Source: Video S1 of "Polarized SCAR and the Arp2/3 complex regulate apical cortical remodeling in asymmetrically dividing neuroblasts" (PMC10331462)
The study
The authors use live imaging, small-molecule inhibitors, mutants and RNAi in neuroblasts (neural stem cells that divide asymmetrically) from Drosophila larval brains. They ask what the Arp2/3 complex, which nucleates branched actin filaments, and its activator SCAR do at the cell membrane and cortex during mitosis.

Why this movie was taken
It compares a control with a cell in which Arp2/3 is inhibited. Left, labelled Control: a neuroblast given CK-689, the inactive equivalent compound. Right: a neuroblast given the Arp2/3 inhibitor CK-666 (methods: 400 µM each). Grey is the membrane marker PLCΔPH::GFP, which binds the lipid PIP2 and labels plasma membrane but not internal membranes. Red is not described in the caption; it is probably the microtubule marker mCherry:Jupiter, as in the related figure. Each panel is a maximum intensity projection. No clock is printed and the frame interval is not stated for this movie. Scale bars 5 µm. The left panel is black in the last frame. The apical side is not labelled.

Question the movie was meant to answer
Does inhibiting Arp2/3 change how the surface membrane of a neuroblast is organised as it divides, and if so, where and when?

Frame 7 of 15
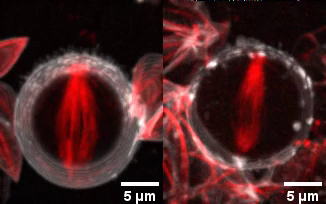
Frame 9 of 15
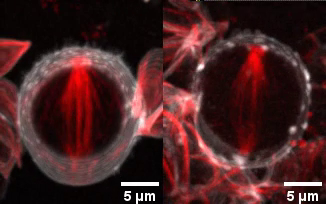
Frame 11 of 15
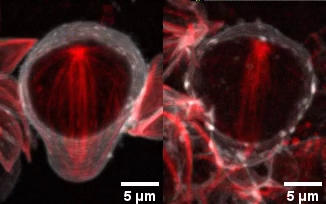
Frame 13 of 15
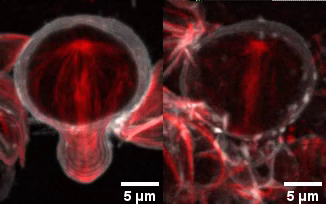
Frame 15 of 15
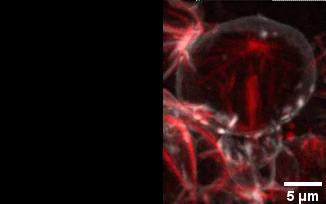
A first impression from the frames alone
Without Arp2/3 activity, surface membrane travels basally as discrete beads. Frames: PLCΔPH-bright spots gathered near the apical pole in metaphase leave it from about frame 8 and line the flanks as separate, fairly evenly spaced beads. They stay compact until a chain crowds toward the furrow, whereas control membrane on the same route is fine texture that becomes smooth. Established: neuroblast membrane features reverse direction and move basally at anaphase through actin-dependent flow. Inference: branched actin may be dispensable for transport but needed to keep the gathered membrane finely divided. The spacing could reflect folds pinched at intervals by a contractile network, or beading of a longer fold.

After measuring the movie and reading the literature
Membrane beads flow basally despite Arp2/3 inhibition
In the one fly neural stem cell shown with an Arp2/3 inhibitor, 4 of the 5 bright membrane clumps that could be followed on one side slid towards the division furrow, but the paper already plots such movement with and without the active drug, and the claimed even spacing is not there.

First, what could not be tested: there is one CK-666 cell, one control cell and no other movie, so whether Arp2/3 loss causes the beads, and how, is open. Counts in many cells at equal depth and membrane imaging in arp3 mutants are missing.

When a fly neuroblast enters mitosis, excess surface membrane gathers apically; at anaphase it flows back towards the furrow. The first reader saw, with Arp2/3 inhibited, membrane travelling as separate, evenly spaced beads, and proposed that branched actin is dispensable for transport but keeps the membrane finely divided.

The travel is real in this cell. Of six spots on the measurable flank in frame 1, five could be followed for at least 13 frames and four of these moved at least 4 um basally, for example 7.1 to 18.4 um from the pole. The brightest keeps about threefold contrast over the membrane, and spots crowd at the furrow. The control flank is finer through early anaphase (variation 0.10-0.16 against 0.38-0.48), and neither an inner-edge strip nor overlaying shifted copies of the CK-666 profile removes the difference, although the control stack is deeper.

Much of the description fails. Five of six spots already sit away from the pole in frame 1. The near-pole spot barely moves, two tracks merge, and one is lost early. Spacing is no more even than random placement, though with four or five spots the test is weak. The control also has spots in early frames and weak, uncertain tracks that drift basally. By frames 13-14 the two cells differ little.

Discrete travelling spots are normal. In untreated neuroblasts, membrane domains reverse at anaphase, move to the furrow and persist; actin loss stops the movement but leaves the domains (PMC8174105). The source tracks punctae moving basally in both CK-689 and CK-666 cells (Fig S3A), says flows are not profoundly affected, and says Arp2/3 is unnecessary for membrane accumulation but required for its organisation. Fig 3B shows the coarse spots. Both halves of the reader's inference are essentially the paper's own conclusions.

What is left is small: coarse clumps persist late on the flank, and two near the pole are visible in the paper's Fig 3B' although the text says domains are gone by cytokinesis. This may be one cell's peculiarity: the control is nearly isolated, the treated cell embedded in tissue.

My reading, about 75% likely: ordinary membrane domains carried by a flow that continues under CK-666. That the drug made them coarser on the flanks is inferred, about 55%.

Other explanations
(a) Cell-to-cell or preparation difference as the main cause of the flank contrast (about 35%): the control is nearly free of neighbours while the CK-666 cell is embedded in tissue, the dimmer CK-666 membrane raises spot contrast (base 71 against 108), and normal cells have discrete domains. Against: the paper reports altered organisation as a drug effect, but without counting spots. (b) Projection depth or display alone (about 10%): the control stack is deeper; against, the overlay test and inner-edge strip keep a difference, but overlaying one arc on itself is only a rough stand-in for depth. (c) Folds pinched at regular intervals by a contractile network, or beading of one long fold (below 5%): spacing is indistinguishable from random, and most spots exist before anaphase. Myosin is not imaged in this movie; the source myosin images (Figs 4 and 6) look continuous along the cortex rather than beaded, but they were not measured. (d) Focus drift or bleaching: the panel dims slowly, but tracks are continuous and bead/base does not fall; unlikely. (e) Internal vesicles: one round spot inside the ring (f1-9) moves with the flank spots and joins the rim by f11, as a surface feature above or below mid-plane would; not excluded spot by spot.

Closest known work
Nearest: PMC10331462 (source, opened): same marker, drug and probably the same cell; reports patchy apical membrane and intact flow of punctae. Left as new: only that coarse spots persist on the flanks and near the pole late in division, in 1 cell. PMC8174105 (LaFoya and Prehoda 2021, opened in part): untreated neuroblasts; discrete domains gather apically, reverse at anaphase, move to the furrow and persist; LatA stops motion but leaves domains; no Arp2/3 passage was found by keyword. PMC9928585 (opened by keyword): branched actin in sensory organ precursors sets cortical bending rigidity and daughter size; no membrane beads in the passages read. PMC8641948 and PMC5680339 (abstract openings only): actomyosin flows in neuroblasts. Reference 35, the parallel study, was not found and is unchecked.

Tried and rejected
Even spacing (random-placement test, no support). Projection depth as the whole answer (overlay and inner-edge strip). Whole-panel blob counts: neighbours and overlapping control texture dominate. First geometry run gave no output; repeated as a check. Added on review: per-spot tracking in both cells, which showed merging, one nearly static polar spot, one early loss and weak control tracks. Speeds in um/min are not given because the frame interval is not stated and may differ between panels.

